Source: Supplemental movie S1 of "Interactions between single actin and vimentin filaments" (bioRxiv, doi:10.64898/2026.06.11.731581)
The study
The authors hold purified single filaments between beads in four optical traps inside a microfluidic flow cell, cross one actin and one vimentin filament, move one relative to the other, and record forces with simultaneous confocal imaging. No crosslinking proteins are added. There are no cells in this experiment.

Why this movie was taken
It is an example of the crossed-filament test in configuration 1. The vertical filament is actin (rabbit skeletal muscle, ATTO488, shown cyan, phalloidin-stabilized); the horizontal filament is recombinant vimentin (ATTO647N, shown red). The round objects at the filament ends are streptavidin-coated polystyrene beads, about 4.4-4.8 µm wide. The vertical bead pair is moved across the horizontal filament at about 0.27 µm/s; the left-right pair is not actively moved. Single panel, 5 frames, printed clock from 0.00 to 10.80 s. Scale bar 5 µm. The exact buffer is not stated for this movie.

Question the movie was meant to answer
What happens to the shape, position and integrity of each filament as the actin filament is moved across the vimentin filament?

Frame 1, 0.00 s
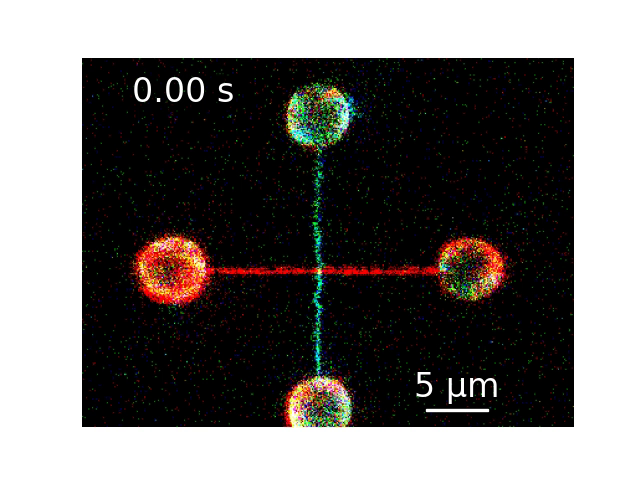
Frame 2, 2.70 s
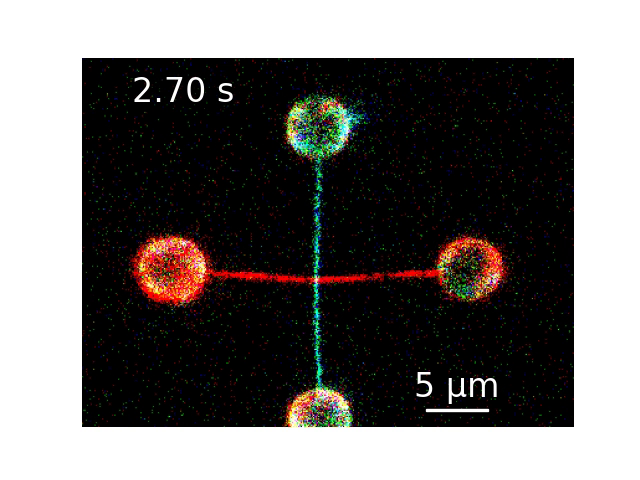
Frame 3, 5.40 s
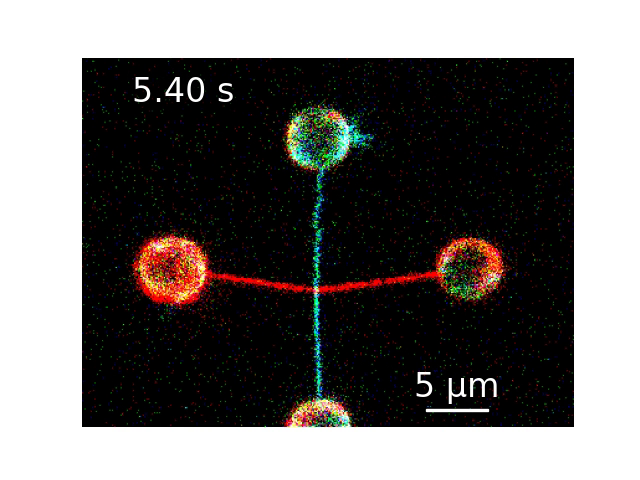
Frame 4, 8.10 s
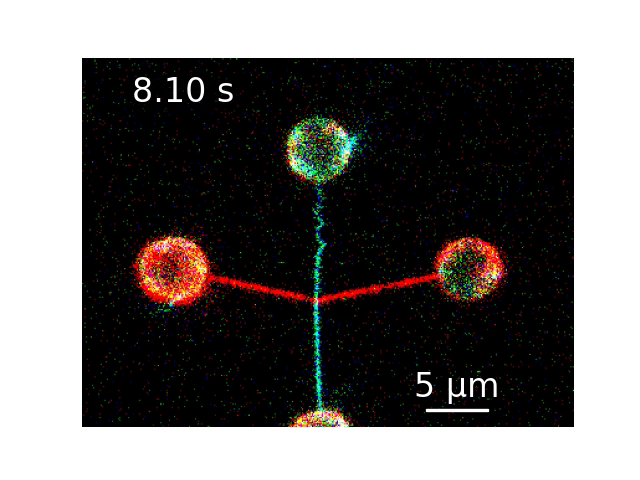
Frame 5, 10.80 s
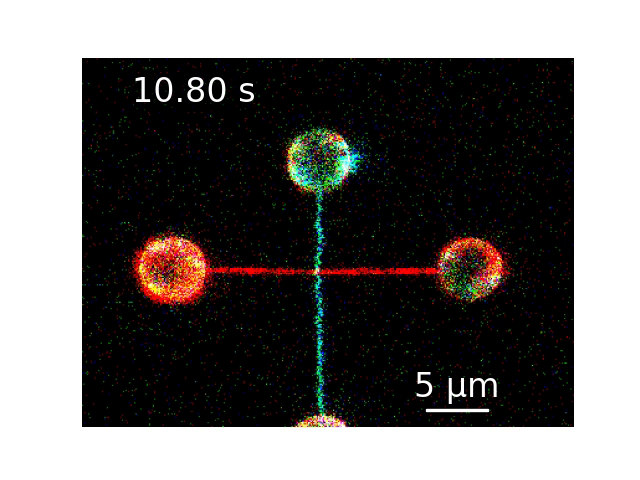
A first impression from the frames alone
Bare actin carries a growing load on vimentin with little slip, then the contact fails before either filament. Seen: vimentin is drawn into a V that deepens over three frames to about 1.9 µm. The crossing nearly keeps pace with actin's beads, and by 10.80 s vimentin is straight again while both filaments remain continuous. Known: no crosslinker was added, and steady viscous drag at constant speed should level off rather than keep growing. Inference: one or a few noncovalent bonds held under load and ruptured, making the contact the weakest link in this pair. Static friction with stick-slip is not excluded.

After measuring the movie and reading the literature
Actin drags vimentin, then lets go
In this one movie, an actin filament moved across a vimentin filament without any added linking protein catches on it, pulls it into a V about 2.3 µm deep and then lets go with neither filament visibly broken; the source paper itself shows and explains this event.

What cannot be tested comes first. No force trace identified with this event, speed series, tailless vimentin or biotin-free control is available, so the number and chemistry of bonds, and whether they failed in one step, stay open. One test went against me: I expected the small lag between actin and crossing to be slack pulled out of the leading actin, but visible slack accounts for 92 nm (upper) and 44 nm (lower) of 300 nm. Out-of-focus slack, bead rotation or real slip may supply the rest.

The observation itself is real, for one pull. Vimentin is drawn into a straight-armed V of 0.73, 1.56 and 2.32 µm, then is straight to within 0.06 µm. The first reader's 1.9 µm is an underestimate. The crossing follows 89% of the bead travel; afterwards actin passes 3.2 µm across vimentin with no V. Both filaments remain continuous. The leading actin segment straightens steadily. The trailing one straightens a little in frame 2 and only then slackens; both reverse on release. Force must therefore have passed through the crossing.

Steady drag is unlikely: relative motion is smallest when the V is deepest, and in Movie S3, with the filaments swapped, the moving pair crosses for several frames at similar speed without a V. A local snag or a streptavidin bridge between the biotinylated filaments remains possible; I found no control for the latter. V depth is set by the traps and is not a force.

'The weakest link in this pair' is too broad. Of five loadings in the three movies, the contact let go with both filaments intact in two and actin broke in three. S2, probably the same beads, includes actin breakage after a V of about 2.1 µm. In the paper's Fig S6, a selected set, actin broke at lower force than the later contact rupture in nine of nine pairs.

The finding is the source paper's own. Fig 2a(i) prints these frames with 'Interaction' and 'Interaction breaks', and the text describes the taut and slack actin. Fig 1c gives the rise and sudden drop, Fig 3a the frequencies, Fig 4 the same behaviour with actin bundles, Fig 5 the competing-bond model and Fig S2 the buffers. The nearest earlier paper opened, PMC8213705, used the assay on microtubule-vimentin pairs. Only the 0.30 µm limit on relative motion is additional. Interest is low.

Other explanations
1. Steady viscous drag (about 2%). For: deflection along the motion. Against: relative motion is smallest while the V is deepest, and there is no V when crossing resumes or in S3 frames 3-7.
2. Contact with small slips, static friction or several bonds (about 25%, a version of the main explanation). For: 0.30 µm relative motion, most of it not accounted for by visible slack. Against: front-loaded, decelerating lag; lower actin straightens. Slips between frames are unresolved.
3. Snag on a kink, label cluster or aggregate (about 7%). For: one pull in this movie. Against: no aggregate visible at the crossing; 71 interaction breaking events in 22 pairs in Fig 2b.
4. Bridge by streptavidin shed from beads (about 5%). For: both filaments are biotinylated (10% vimentin, 30% actin), and a search for streptavidin, biotin, BSA and passivation found no control. Against: most movements give no interaction (62.7%), and such a bridge would be expected to outlast actin (established knowledge).
5. Filaments at different depths (below 1%): cannot give the V or the tension asymmetry.
6. Hidden actin break that rejoined (about 1%): actin is continuous in frame 5, though Fig S6 shows that broken actin can reattach to a bead.

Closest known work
Nearest: the source preprint 10.64898/2026.06.11.731581 (opened): same event, same reading; nothing in the finding is left as new except an image-based limit on relative motion (0.30 µm), which I did not find in it.
PMC8213705 (opened, passages): nearest earlier paper; same four-trap crossed assay with force rise and rupture, 1-65 pN, two-state model; differs in using microtubule-vimentin pairs and in finding detergent and magnesium effects.
PMC10903411 (opened, passages): review; four-trap vimentin-vimentin measurements, conflicting actin-vimentin rheology including Esue 2006, and a call for direct measurements; no single actin-vimentin pair.
PMC11763517 (opened, passages): AFM pulling of nestin tail from actin; different protein and geometry.
PMC6744490 (abstract only): tail-dependent vimentin-cortex association in cells.

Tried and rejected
Slack as full cause of the lag: tested by 2D contour length and not confirmed. My first draft said the lag was mostly slack; withdrawn. Side-bead displacement as force readout: frame 4 shifts inward about 50-110 nm, scatter up to about 60 nm, stiffness unknown, so no force quoted. Free two-line fit of the straight filament in frame 1 gave a false apex (x = 400), refitted. Bottom bead in frame 5 not used (off field). S3 frames 10-11 and S2 frame 14 fits are imprecise or on broken actin, so no depth is quoted. 'Weakest link in this pair': S2 appears to show the same beads (image correlation 0.93 and 0.91, against 0.94 within S1; identity inferred), and there actin broke after a last-seen V of about 2.1 µm.

